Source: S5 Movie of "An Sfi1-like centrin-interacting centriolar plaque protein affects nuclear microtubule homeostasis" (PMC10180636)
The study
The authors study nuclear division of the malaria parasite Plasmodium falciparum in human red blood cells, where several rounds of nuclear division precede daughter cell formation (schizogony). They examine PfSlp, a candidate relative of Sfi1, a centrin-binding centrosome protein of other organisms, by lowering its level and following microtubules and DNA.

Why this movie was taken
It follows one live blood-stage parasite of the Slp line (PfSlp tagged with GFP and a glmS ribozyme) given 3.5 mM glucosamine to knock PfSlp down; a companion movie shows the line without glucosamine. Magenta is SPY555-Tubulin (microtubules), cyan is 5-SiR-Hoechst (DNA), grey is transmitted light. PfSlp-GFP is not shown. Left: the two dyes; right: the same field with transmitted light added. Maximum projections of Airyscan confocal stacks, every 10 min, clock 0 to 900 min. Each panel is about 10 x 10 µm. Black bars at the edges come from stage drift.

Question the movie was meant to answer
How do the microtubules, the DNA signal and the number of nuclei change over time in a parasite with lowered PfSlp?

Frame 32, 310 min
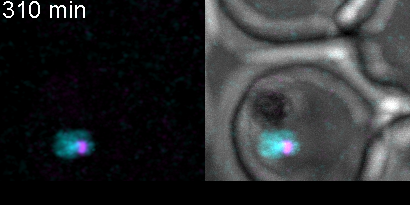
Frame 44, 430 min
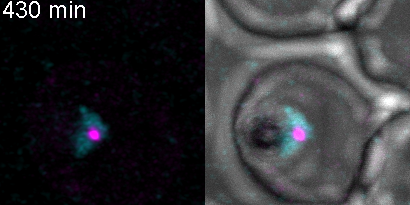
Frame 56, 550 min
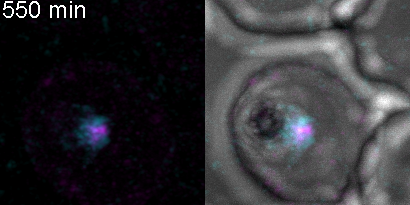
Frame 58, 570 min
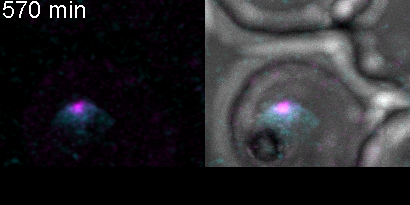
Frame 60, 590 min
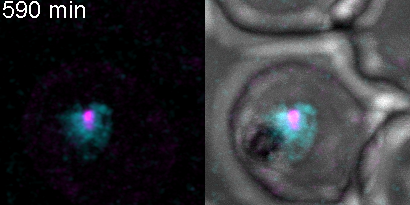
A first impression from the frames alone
Array loosening recurs at roughly regular intervals, each near a DNA-signal rise, as if a nuclear cycle keeps running without division. Seen: tubulin spreads out or opens three times, at about 200-260, 520-560 and 790-820 min, with midpoints roughly 250-320 min apart. The notes record DNA-signal rises at 270-310, 580-630 and from 780 min. In the first two cycles the DNA looks dim while tubulin is spread (about 230-250 and 540-570 min), then tubulin regathers and the DNA signal rises. The third differs, because the DNA brightens as the array opens. Known: hemispindle rearrangement into an early spindle coincides with replication onset in normal parasites. Inference: with PfSlp low, a replication and microtubule cycle may continue while spindle extension fails, giving an endocycle-like state with no checkpoint holding back replication. Three events, the first of them in a hemispindle, cannot prove periodicity.

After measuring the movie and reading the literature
Stuck malaria nucleus may cycle again without dividing
In one malaria parasite with lowered PfSlp, the compact spindle once loosened into a spread array without splitting the nucleus and then partly gathered again as the DNA signal rose, which may mean that the nucleus left mitosis and began a second round, but this was seen once in one cell and shows no regular rhythm.

The decisive tests, a PCNA marker of S phase, pole markers and a second treated cell with DNA, cannot be run on these movies. What follows rests on one cell.

A malaria nucleus normally carries a fan of microtubules, the hemispindle, which gathers into a compact spindle as DNA replication starts; the spindle extends, the nucleus splits, and each daughter again shows a hemispindle (PMC10470535). Does a parasite with lowered PfSlp repeat this without splitting?

One of the three proposed events fits. In S5 the hemispindle gathers at 270 min and the DNA signal rises from about 30 to 90 units by 330. The array stays compact for about 240 min. At 520-570 min it opens: the tubulin share near the peak drops from about 0.7 to 0.4, and nuclear tubulin away from it rises two- to threefold, within one DNA mass. It then partly closes, to 0.55, while DNA signal climbs from 55 to about 180-200 by 610-630 min.

The untreated S4 cell runs the same order faster and with division. I therefore read the S5 event as mitotic exit without segregation followed by more replication. That is inference.

Several measurements go against it. Summed tubulin falls about 15 percent at opening, more if clipping hid signal. DNA texture varies, and DNA signal dips before it rises, so focus or dye may contribute. The second rise exceeds one doubling. Regathering is incomplete. In S4 the DNA rise at 240-300 min is clear in one measure and weak in another.

The three-beat rhythm is not supported. The first "loosening" is the late hemispindle, spread before 200 min. The third is a break-up into several foci with a transient DNA lobe; DNA rises before or with it and the array never regathers. It falls beyond the period the authors trust for Hoechst. Absence of a checkpoint is not shown: the compact stage is longer than in S4.

The paper reports extensions and contractions, long spindle stages and DNA increase without division. Its response letter plots a stepped DNA trace, labelled as this cell, with one nucleus, though its timing does not overlay mine by eye. It does not join tubulin loosening to the next DNA step. The nearest opened paper shows MCMBP-deficient nuclei continuing mitosis undivided. What remains is a live, ordered sequence seen once. S3 hints at the tubulin part without DNA. It is a new case of a known kind, worth testing with PCNA and centrin reporters.

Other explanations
1. Failed anaphase extension and recoil, unrelated to replication timing (0.25). For: the paper reports several short extensions and contractions in failing cells; S3 opens at about 400 min, is two-lobed at 470-500, then shortens. Against: in S5 tubulin spreads in a fan or short bar and a large DNA rise follows within 10-50 min. A failed anaphase may also be how mitosis ended, so this overlaps the best explanation.

2. Focus, tilt, or changed dye uptake (0.15 for event 2). For: DNA dims about 25 percent before each rise; summed tubulin falls about 15 percent; DNA texture sharpness varies from 0.058 (520) to 0.042 (540); DNA jumps from 55 to 88 in one frame; the authors warn of phototoxicity and changing Hoechst permeability beyond 450 min after spindle formation, about 720-730 min here. Against: the change lasts six frames, most tubulin signal is redistributed into the nucleus, and thresholded DNA area later doubles. Stronger for event 3.

3. Bleed-through of DNA dye into magenta (0.02). Against: nuclear magenta is high while cyan is dim.

4. Chance alignment (0.1). One clean event; the coupling is expected from S4 and PMC10470535.

The rivals overlap, so the numbers are not exclusive.

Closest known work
Nearest: PMC8620465 (opened at passages). MCMBP-deficient parasites fail nuclear fission, become aneuploid and undergo further mitoses, with two spindles and four MTOCs seen in one nucleus. Differs: fixed expansion microscopy, another protein, no timing in one living cell. Left as new: the live order of spindle, loosening, DNA rise and larger spindle in one undivided nucleus.

PMC10180636 (opened; source): same cell, continued DNA increase without division, extensions and contractions; does not align tubulin state with DNA steps.

PMC10470535 (opened at passages): hemispindle rearrangement coincides with S-phase onset, with successful division between rounds.

PMC9980825 (opened at passages; review): schizonts continue to replicate under drugs that interfere with the spindle; polyploid nuclei known only from mutants.

PMC11237077 (opened at passages): PfNDC80 and PfNuf2 disruption does not prevent chromatin duplication.

PMC8092294 (opened at passages): SEA1-null parasites complete DNA replication but missegregate.

PMC12946202: opened, keywords returned one introductory passage, not used. PMC13408688: abstract opening only.

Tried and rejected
Periodicity: one usable interval only; event 1 has no loosening onset and event 3 does not regather.

Defocus as full cause of event 2: not favoured, but not excluded as a contribution, since summed tubulin falls about 15 percent and DNA texture varies.

DNA folds as ploidy: rejected, because the signal dips between rises in S5 and S4 and clips late.

DNA minima in frames 5-6: artefact of the black bar cropping the nucleus.

Repeat in S3: tubulin loosens at about 400 min after 190-200 min compact, then shortens to about 600; no DNA channel and much clipping, so not counted. S2 measures were noisy and not used.

Matching the response-letter trace to S5: did not overlay by eye; not digitised.

